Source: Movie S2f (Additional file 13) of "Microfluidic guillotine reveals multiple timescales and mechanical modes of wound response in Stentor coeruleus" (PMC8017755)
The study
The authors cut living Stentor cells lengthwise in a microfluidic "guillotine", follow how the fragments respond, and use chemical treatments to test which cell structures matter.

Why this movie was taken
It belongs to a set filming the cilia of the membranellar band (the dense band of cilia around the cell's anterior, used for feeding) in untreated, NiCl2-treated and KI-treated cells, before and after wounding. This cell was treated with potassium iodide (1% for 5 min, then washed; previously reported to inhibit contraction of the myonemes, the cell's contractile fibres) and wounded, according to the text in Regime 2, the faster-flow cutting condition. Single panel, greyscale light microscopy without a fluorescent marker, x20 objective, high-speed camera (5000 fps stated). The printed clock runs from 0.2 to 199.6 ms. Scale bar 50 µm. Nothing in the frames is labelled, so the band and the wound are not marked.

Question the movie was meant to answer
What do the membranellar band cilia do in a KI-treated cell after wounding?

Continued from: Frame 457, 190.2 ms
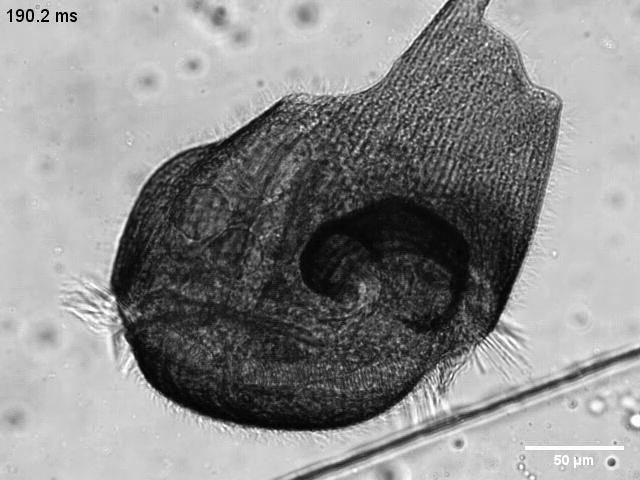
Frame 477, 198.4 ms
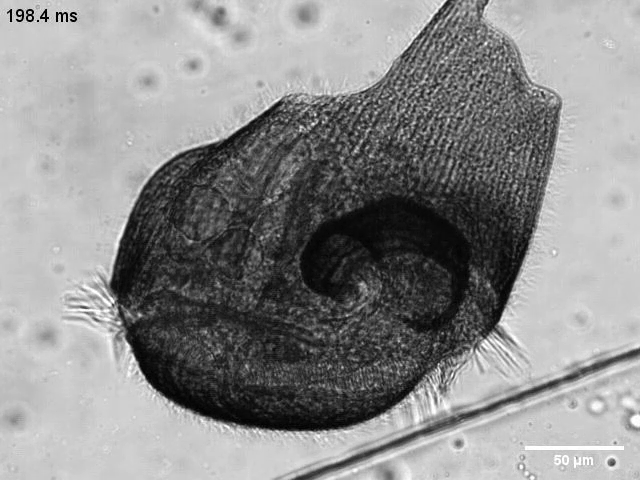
The membranellar cilia at the cell's corner on the flank with the splayed group begin to bunch about when their slower rhythm predicted, so this region keeps its own repeat in the KI-treated, wounded cell. From about 193 ms the posterior shafts swing forward and darken, and by 195–198 ms the fan has fewer, thicker bundles. The posterior edge last turned back at about 142 ms, so a cycle near 55 ms puts the next turn at about 197 ms. The turn itself is not yet clear, and the shift is modest.

The single tuft continues its sixth reopening: its shafts straighten and reach outward, and a broad group on the posterior side tilts toward the tapering posterior, so the splay is nearly restored. Beside the oral pouch, the bright streak becomes a narrower patch edged by a darker band, probably as cilia there change angle.

The cilia farther anterior barely move and the outline holds. Beating therefore persists across the recording, but this one cell cannot show whether KI or wounding altered its rate or coordination.

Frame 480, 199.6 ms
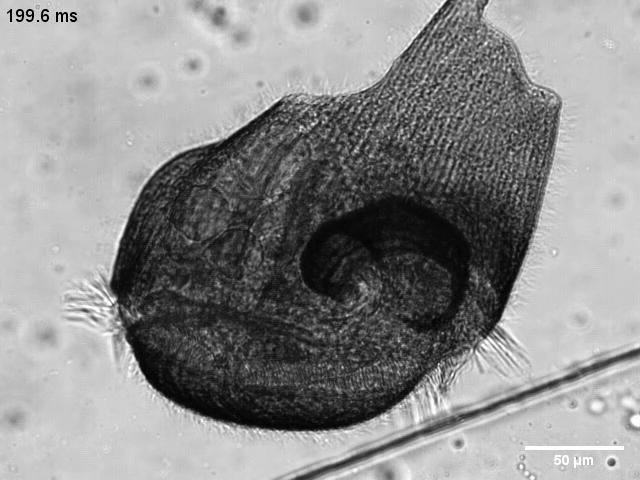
The membranellar cilia barely change over this last 1.2 ms, as expected when so short an interval covers only about 3% of the single tuft's roughly 35 ms cycle. The tuft ends in its sixth reopening, with shafts directed outward and a fan tilted toward the tapering posterior, close to the full splay.

At the cell's corner on the opposite flank, the shafts are still long and partly separated, with at most a slight shift in their spacing. The bunching there has only begun, so the rate of about 18 Hz rests on the three earlier ones.

The cell outline still holds and no cytoplasm escapes. Membranellar beating thus survives KI and wounding in the visible parts of this band, probably because axonemal dynein remains active. Local phasing also survives: crests cross the cell face toward the tuft, and reversals pass along the corner. Coordination along the whole band is not shown, since the two regions keep different rates.

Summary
Stentor feeds with its membranellar band: cilia packed into membranelles around the anterior, bent by axonemal dynein and, in healthy cells, phased into metachronal waves. In this KI-treated, wounded cell, two visible parts of the band keep beating over 200 ms.

The single tuft gathers into curved bundles near 10, 45, 82, 115, 150 and 184 ms, reopening between gatherings. Its cycle averages 35 ms (29 Hz), with intervals of about 33–37 ms. On the opposite flank, membranelles at the cell's corner bunch three times, about every 55 ms (18 Hz). A fourth bunching has begun by 199.6 ms. Cilia slightly anterior to this corner barely move.

The beat moves water: particles in front of the tuft are drawn toward it at roughly 45–75 µm/s, and one beside it rocks with the early strokes while being carried 16 µm outward and posteriorly.

The cell outline and cortical rows shift by less than 1 µm, so myoneme contraction does not drive these movements. That fits KI inhibition, but no contraction stimulus was seen.

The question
The movie answers it largely. Membranellar cilia clearly still beat after KI and wounding: the tuft is gathered and curved at 9.6 and 151.8 ms, and splayed at 60.2 and 135.2 ms. At the corner, thick bundles at 151.8 ms separate into a fan by 159.2 ms. The cilia also remain attached in these regions.

Local coordination survives. On the cell face inside the tuft, dark crests, probably metachronal waves, move toward the tuft at 0.65–0.95 mm/s and repeat every 33 ms or so. Published waves in intact Stentor travel at about 0.58 mm/s (PMC7017328). At the corner, each reversal passes from posterior to anterior over 8–20 ms. No wave joins the two regions.

In the other films of this set, an unwounded KI-treated cell beats near 26 Hz and untreated cells near 28–29 Hz, with clear travelling crests in all; a NiCl2-treated wounded cell shows no such waves. The tuft's rate is therefore ordinary, while the corner is slow. With one cell and no earlier recording of it, the movie cannot say whether KI or wounding slowed the corner. The wound itself cannot be identified.

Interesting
1. The two regions beat at different rates, 29 and 18 Hz, and the streak beside the oral pouch changes still more slowly, about every 65 ms. In other Stentor, cutting the fibres between membranelles stops or alters the waves (PMC7017328), so an interrupted band could leave each piece with its own rhythm. I am fairly sure of the difference, but not its cause; the pouch value rests on few events. Filming the same cell before and after a cut through the band would test this.

2. Cilia just anterior to the active corner stay nearly still throughout. They may be impaired, held by the nearby fibre, or beating along the line of view. I am fairly sure of the low visible motion, but not its cause. Rotating the cell away from the fibre, or tracking flow there with beads, would separate these.

3. A clear, thin-walled round compartment with a line leading from it lies inside the tuft's flank, unchanged over 200 ms. It may be the contractile vacuole, which expels excess water (PMC8511388), and a canal. Identity is uncertain. Filming for minutes would show whether it fills and empties, and whether wounding alters that.

